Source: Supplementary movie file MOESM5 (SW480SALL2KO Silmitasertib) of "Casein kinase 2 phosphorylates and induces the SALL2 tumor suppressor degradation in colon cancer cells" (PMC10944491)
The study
The authors ask whether CK2 regulates SALL2, and whether SALL2 matters for how cancer cells respond to the CK2 inhibitor Silmitasertib (CX-4945). They compare human SW480 colorectal cancer cells with normal SALL2 and SW480 cells in which SALL2 was knocked out by CRISPR/Cas9.

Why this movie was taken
It is one of four matching movies (wild-type or knockout, each with DMSO vehicle or Silmitasertib). This one shows SALL2-knockout cells; the paper's treatment is 25 µM Silmitasertib. Grey is the transmitted-light image of living cells in culture. Green is Sytox Green (30 nM in the medium), a dye used to mark dead cells. Single panel, IncuCyte S3 live-cell imager, one image every 1 h for 24 h; clock at lower right (days, hours, minutes). Scale bar 200 µm; field 0.88 x 0.65 mm.

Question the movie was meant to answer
How do the appearance and survival of SW480 cells lacking SALL2 compare over 24 h in Silmitasertib with those of cells that have it?

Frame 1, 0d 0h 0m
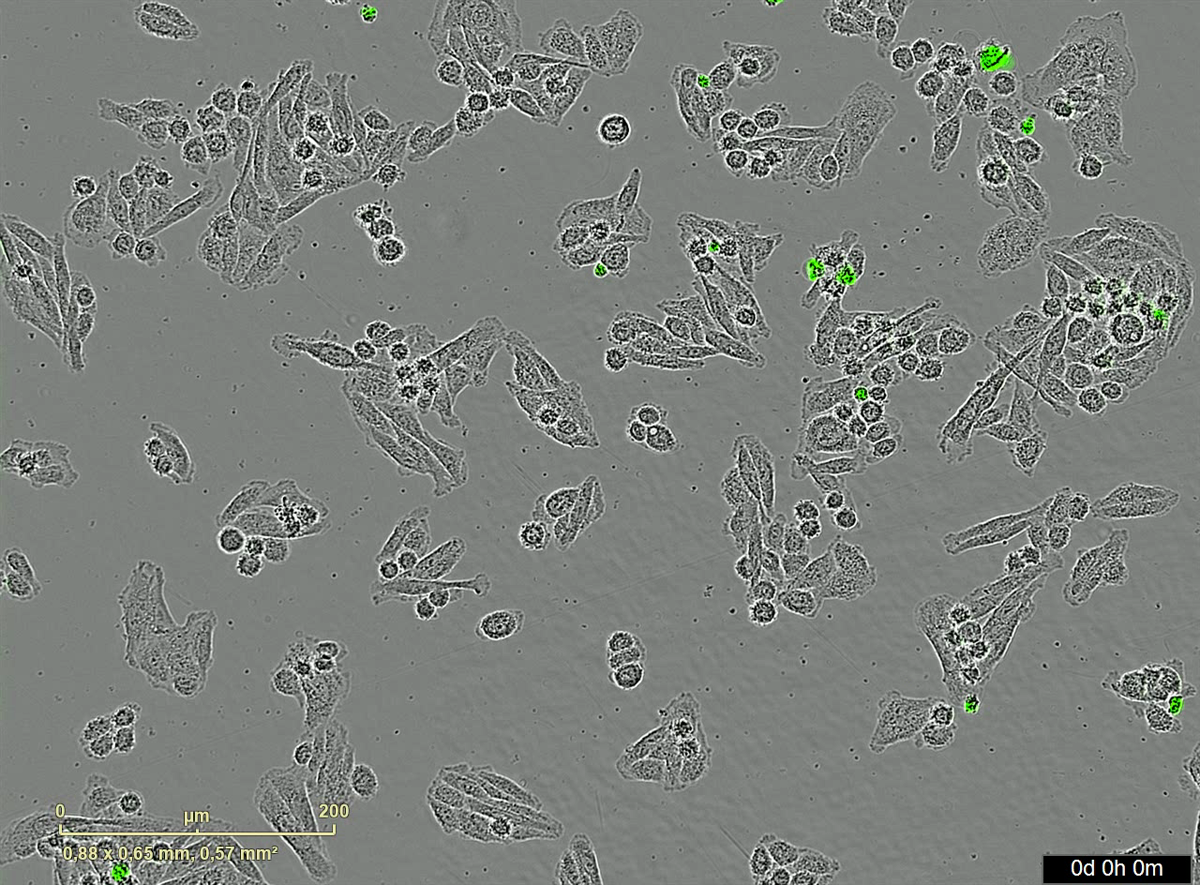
SW480 cells are colorectal carcinoma cells that grow as adherent, loosely joined epithelial islands, with both spread, spindle-like cells and rounded ones. They rely on CK2, a constitutively active serine/threonine kinase that in many tumours supports survival signalling, protein synthesis and cell-cycle progression. Silmitasertib competes with ATP at its catalytic site. These cells also lack SALL2, a zinc-finger transcription factor linked in other work to control of proliferation and stress-induced death, so the film probes how they withstand CK2 loss without it; the wild-type and DMSO movies are needed to say what SALL2 contributes. Sytox Green enters only when the plasma membrane fails and then brightens on nucleic acid, so it marks late death and misses injured cells that are still sealed.

At the first time point the population is largely alive. Most cells exclude Sytox and lie flat in islands with intact edges and open substrate between them. Many round cells sit on or beside these islands; they could be loosely attached, mitotic or early dying, and one image cannot separate these. Only a dozen or so cells or small clumps hold dye, mostly among the crowded round cells, probably background death from culture and handling, although the interval between drug addition and this frame is not given.

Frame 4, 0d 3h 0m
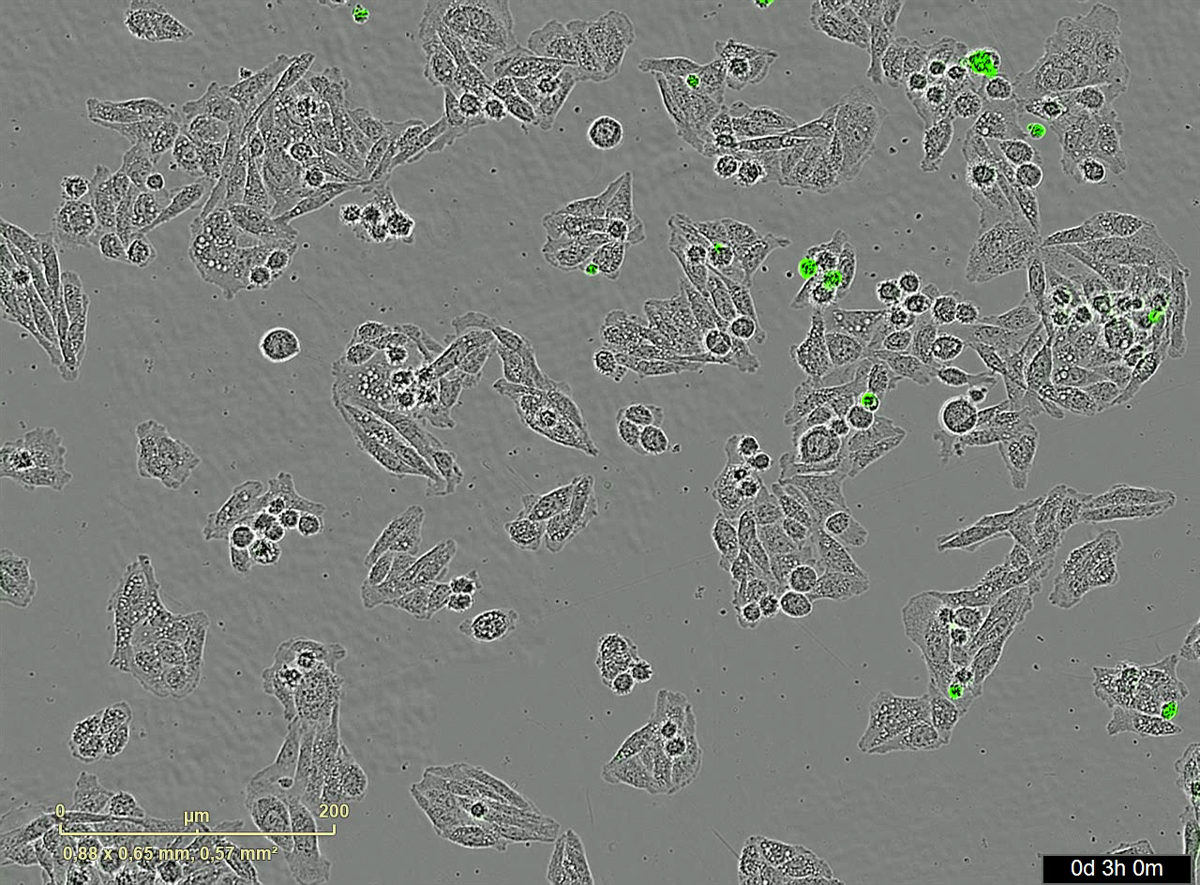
The knockout cells are filling with vacuoles while their plasma membranes stay sealed. Clear, round compartments are sparse at 1 h, obvious by 2 h and in more cells by 3 h, especially in flat cells of the upper-left and lower-left islands. Other studies of Silmitasertib in colorectal cancer cells describe macropinocytic vacuoles and methuosis, in which fluid-filled endosomes enlarge and fuse. That is the likely process here, but transmitted light cannot identify the compartments, and the effect may not run through CK2 alone.

Adhesion is also changing. Many round cells around the upper-left and central islands have flattened into them, so a good share of the early round cells were alive and still spreading. In contrast, two elongated cells at island edges pulled in their processes and became large spheres, either entering mitosis or losing adhesion. Sytox-positive cells have hardly increased, so vacuolation precedes any wave of membrane failure.

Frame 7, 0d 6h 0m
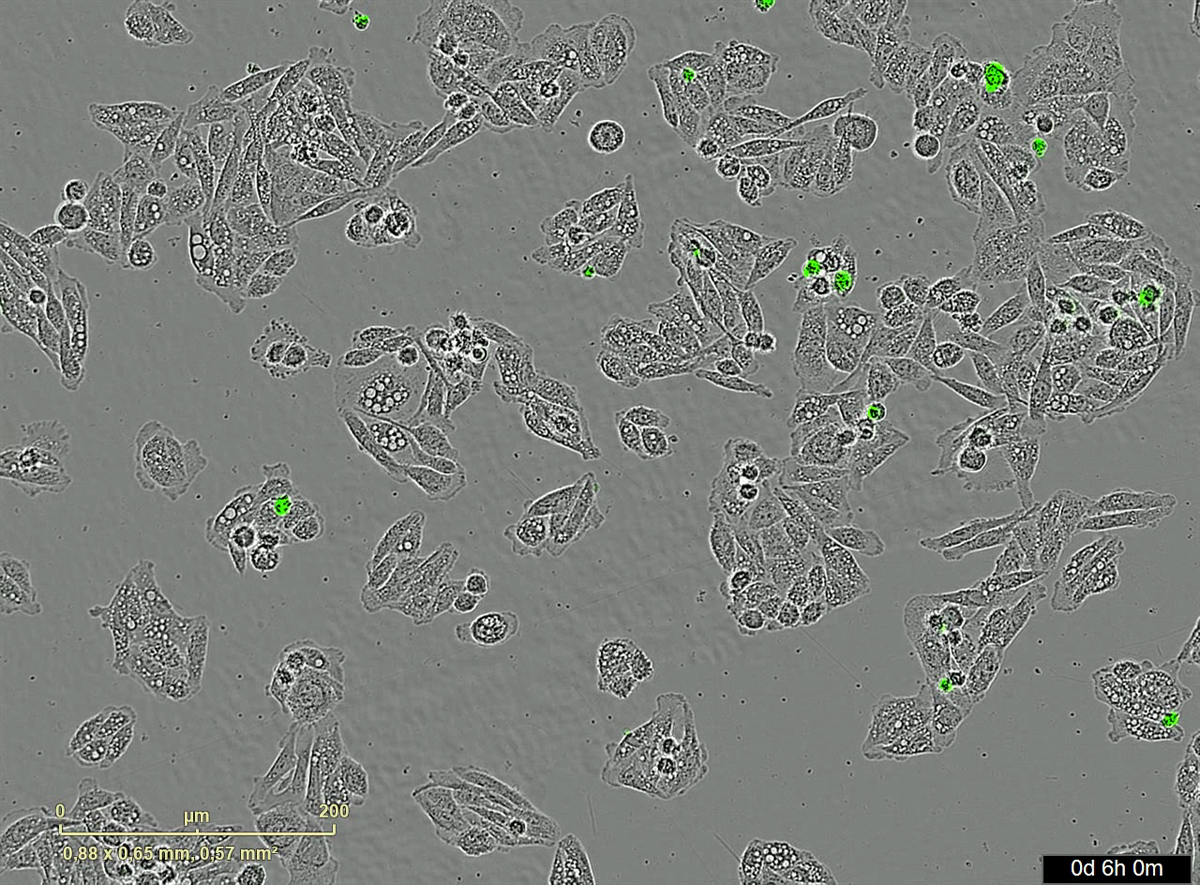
The vacuolated knockout cells are now accumulating fluid in fewer, larger compartments, and their membranes still hold. In the central-left island one cell is packed with big vacuoles. A cell at the lower edge of the upper-left island went from many small vacuoles to a few about 10 µm or more across. This pattern suggests fusion plus continued fluid uptake, as expected if macropinosomes or endosomes cannot be recycled or matured, though hourly images do not resolve single fusions. The response is uneven, as many neighbours carry only small vacuoles.

Cell division continues in the drug. The isolated sphere on the left became two cells by 4 h and the large one beside the right-hand islands by 5 h; both pairs then began to spread. Rounding there was therefore mitotic, not detachment. These cells had probably committed to mitosis already, so later entry remains untested. Several round clusters also flattened further. Only one clear new Sytox-positive cell appeared, at 4 h in a left-hand cluster, so death still lags well behind vacuolation.

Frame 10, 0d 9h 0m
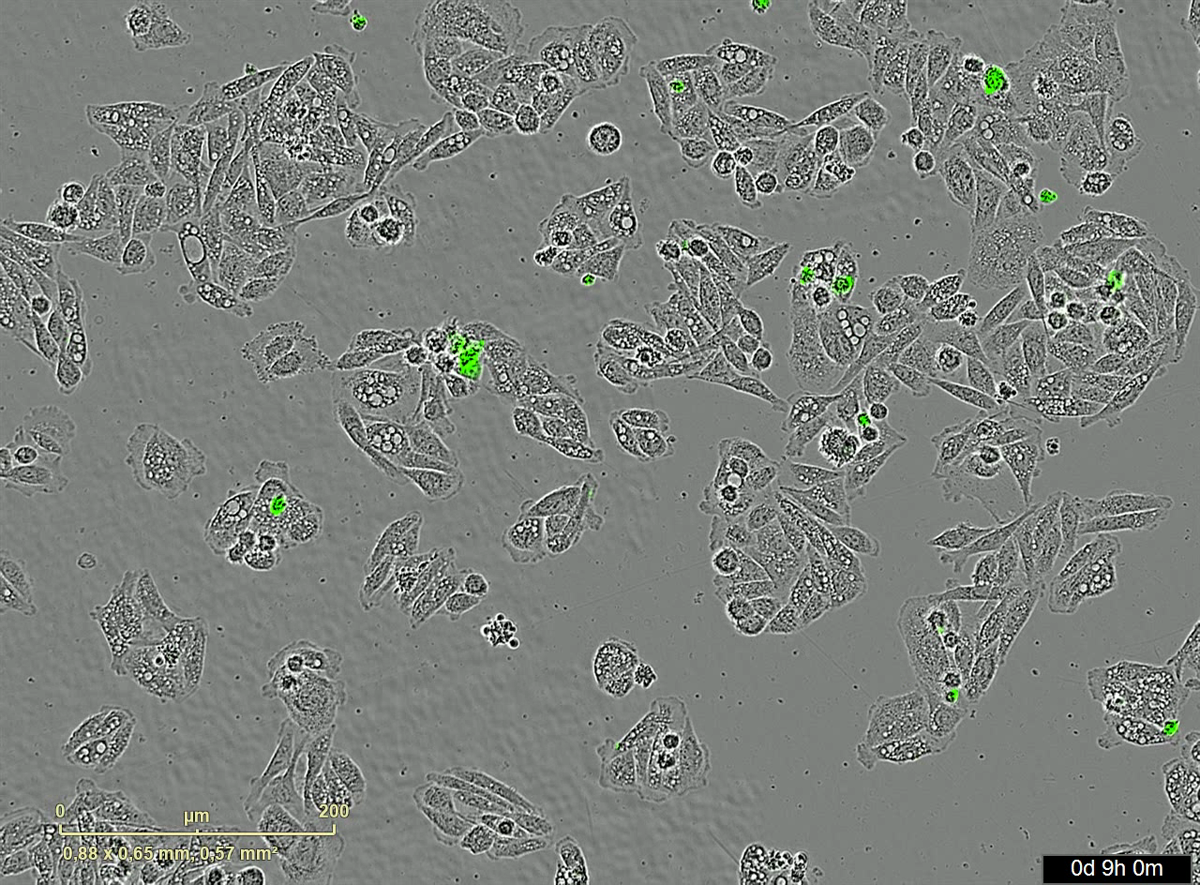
Some knockout cells are now dying, while others are still enlarging their vacuoles. A small, isolated vacuolated cell below the central-left islands rounded up by 8 h and had broken into a cluster of blebs by 9 h, yet excludes Sytox. Another cell in a right-hand island becomes a blebbing sphere between 8 and 9 h, and a bottom-edge island contracts into knobbly clumps, also without dye. Such blebbing probably reflects actomyosin contraction as in apoptosis, but without a caspase marker the route is unproven; death may be under way before the membrane leaks.

Membrane failure is abrupt but local: a clump in the crowded centre of the central-left island fills with Sytox between 7 and 8 h and stays bright. Its heavily vacuolated neighbour still excludes dye, so large vacuoles do not mean immediate rupture. In an elongated cell of the upper-left island one vacuole has reached about 20 µm in length.

Cells also still enter mitosis in the drug. In the upper-central island a cell that lay flat at 5 h rounds up at 6 h, is a sphere at 7 h and is two cells by 8 h, so at least this cell began division several hours into the film. Another isolated sphere stays round and undivided, perhaps delayed in mitosis or unable to spread.

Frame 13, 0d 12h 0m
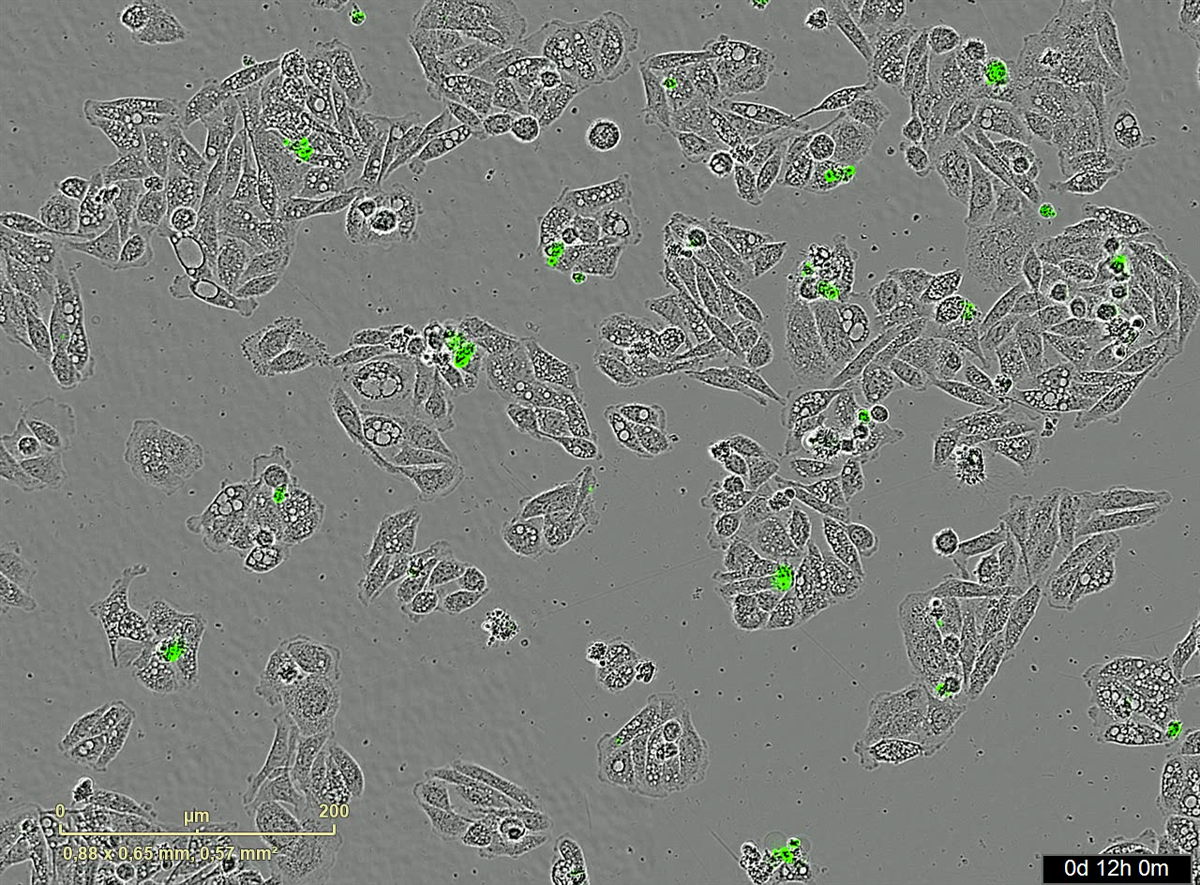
Membrane failure is now spreading through the knockout population. Sytox appears in about eight new places within these three hours, against one in the previous three: first in the upper-central island by 10 h, then in the upper-left and other islands by 11 h. Some of these deaths have visible steps. The knobbly, contracted clump at the bottom edge, dye-free at 9 h, takes up Sytox at 12 h as a clear blister swells from it, and a cell in the lower-central island is a compact round body at 10 h, then stains at 11 h. This supports blebbing or rounding as a stage before leakage, though of variable length: the isolated cell that fragmented by 9 h still excludes dye. In a small, isolated cluster of vacuolated cells, one member had blebbed by 9 h and a second does so by 10 h; both also remain sealed, so Sytox undercounts committed deaths.

Vacuoles also keep growing in surviving cells. Two touching cells at the edge of the upper-left island each come to hold one dominant vacuole. The upper one's is about 25 µm long, while in the lower cell five or six compartments at 10 h become two or three at 11 h and one at 12 h, which is best explained by fusion. Both exclude dye, so vacuole size alone does not set the time of rupture. The isolated sphere remains undivided, consistent with mitotic delay or failed spreading.

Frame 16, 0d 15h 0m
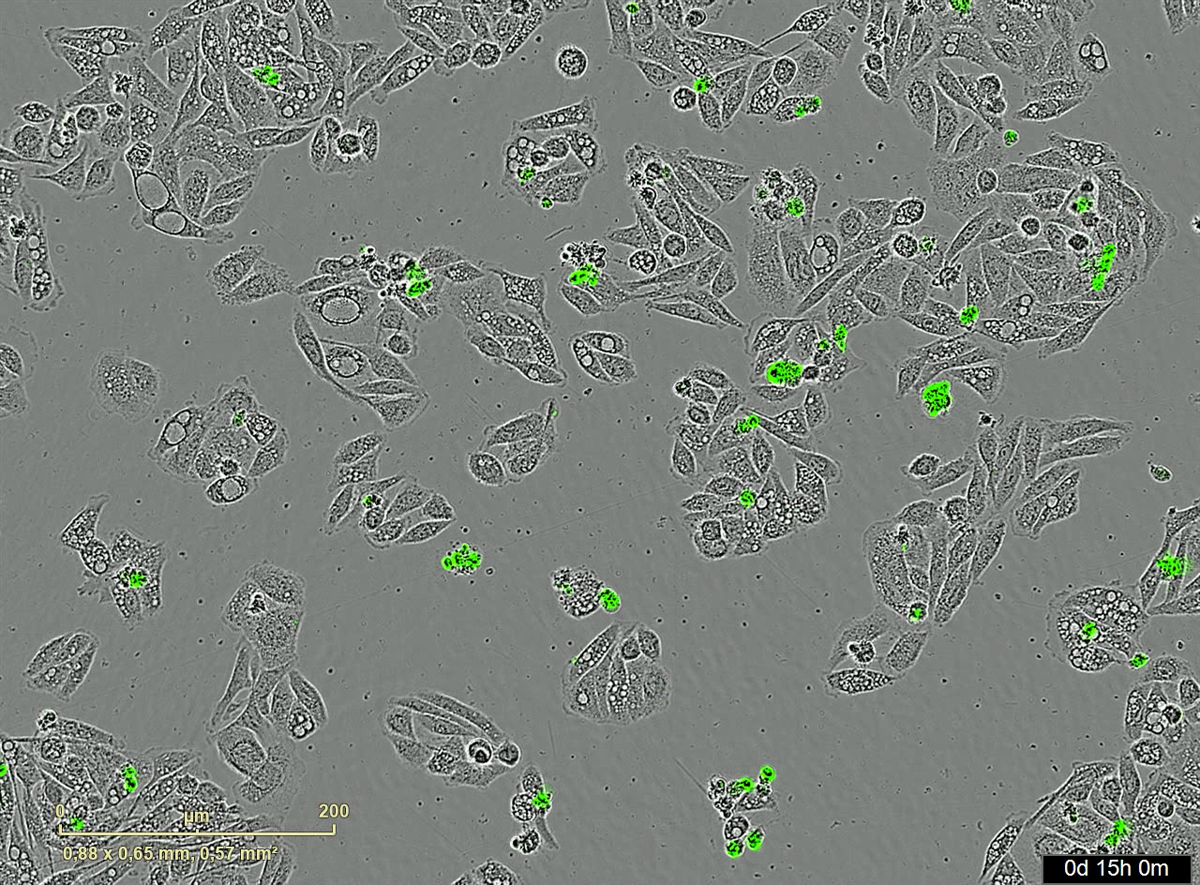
Membrane failure is now catching up with the knockout cells that had already contracted, and 14 h brings the most new stained sites of any hour so far, at least seven. A rounded, blebbing cell at the free edge of a right-hand island stays sealed at 13 h, then fills with Sytox by 14 h. The central-right cell that had become a blebbing sphere at 9 h stains faintly at 13 h and brightly at 14 h. The isolated cell that had fragmented by 9 h also stains at 14 h, as does one rounded member of the small isolated cluster, which first swells into a clear blister at 13 h; the member that blebbed at 10 h is still almost free of dye. The gap from blebbing to leakage is therefore about four to six hours in these cells. That delay, with swelling at the end, fits apoptosis passing into secondary necrosis, though methuosis-linked rupture remains possible.

Survivors keep consolidating fluid: a right-hand cell with several vacuoles holds one dominant vacuole by 14–15 h, probably through fusion, and the two upper-left cells with giant vacuoles still exclude dye. The isolated sphere remains undivided. The field shifts at 15 h, so some stained cells at the lower and right edges merely enter view.

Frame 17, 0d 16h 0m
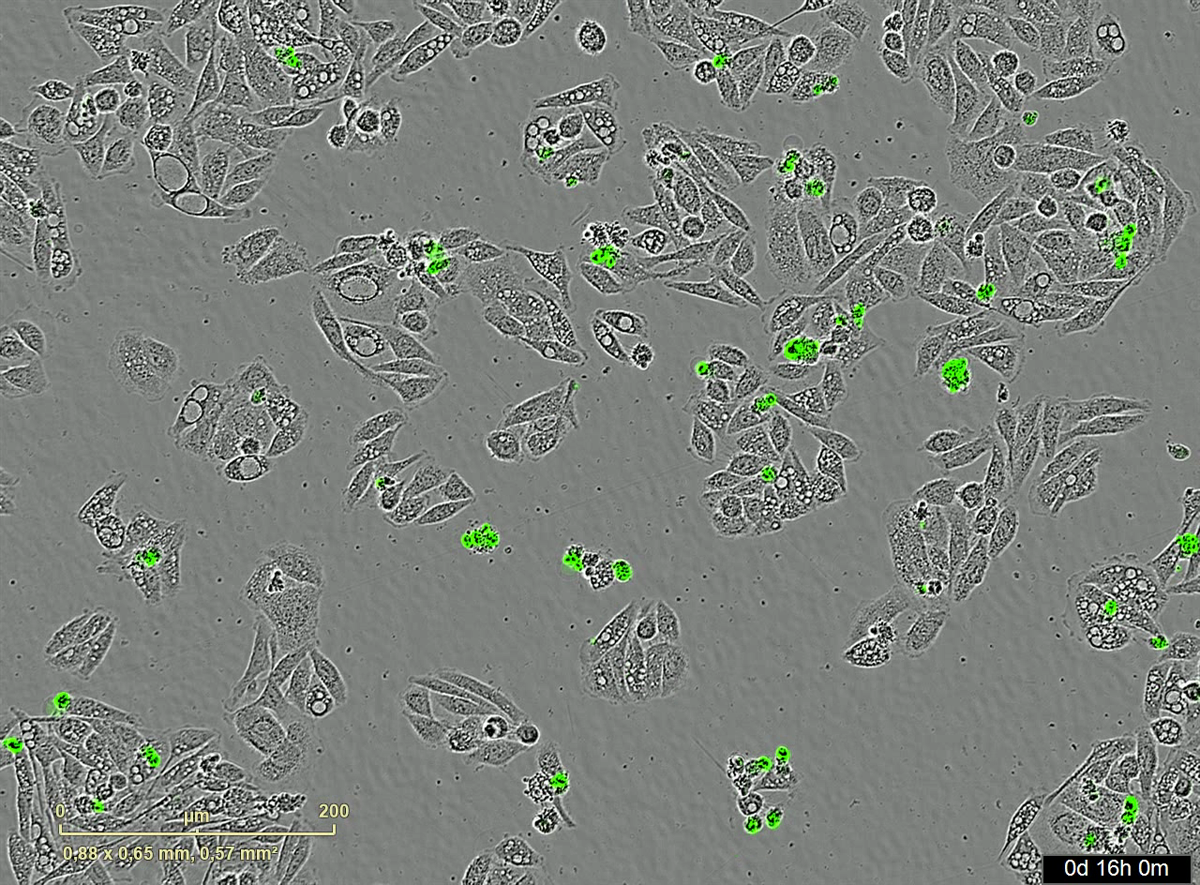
The knockout cells are still dying one at a time: those that rounded or contracted earlier lose membrane integrity while others enter that stage. New Sytox signal appears in a previously dye-free round cell on the lower-left island, in another at the left edge of the central-right clump, and in a second body among the round cells of the upper central-right island; the last two carry a clear blister as they stain, a sign of swelling at rupture. In the small isolated cluster, the member that had blebbed at 10 h now fills, about six hours later and two hours after its neighbour on the other side, while the cells between them still exclude dye. Each cell thus keeps its own schedule even within one cluster.

Meanwhile one member of a small vacuolated central group, flat at 15 h, shrinks into a knobbly sphere, and a spiky, retracted cell in the right-hand island collapses into a compact blebbed body. Both exclude dye, which fits apoptosis-like contraction before leakage.

Viability remains uneven. The two upper-left cells with giant vacuoles stay sealed, and a rounded cell beside the right-hand islands flattens against its neighbour, so some cells can still spread. The isolated sphere remains undivided.

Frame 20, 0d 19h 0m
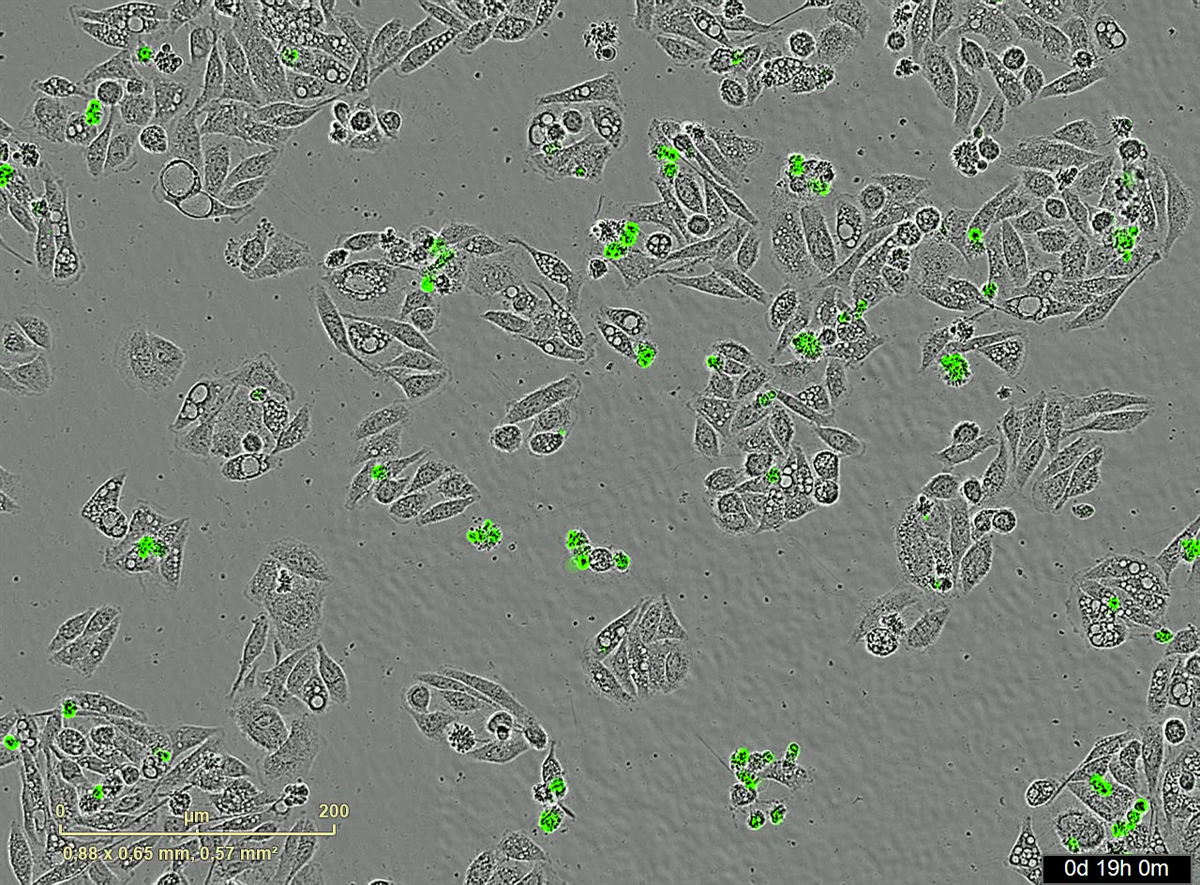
The knockout cells continue to die singly through contraction, blebbing and then leakage. In the small vacuolated central group, the member that was knobbly but sealed at 16 h fills with Sytox by 18 h, a lag of about two hours, while its two vacuolated neighbours still exclude dye. The right-hand cell that had become compact at 16 h fills at 19 h. New leakage also appears in the upper-left and upper-central islands by 17 h, then at the left edge and in a round cell near the lower edge by 18 h, and in the crowded centre of the central-left island at 19 h.

More cells enter the contracted stage: a broad, flat right-hand cell collapses into a blebbed sphere between 18 and 19 h, as expected for rapid actomyosin contraction. The isolated round cell at the top fragments into blebs by 17 h without dividing, yet shows no dye at 19 h; death after mitotic arrest is possible but unproven.

The upper of the two giant-vacuole cells is now a thin rim of cytoplasm around a compartment about 26 µm across, and both remain sealed, so fluid accumulation and leakage still run on different schedules.

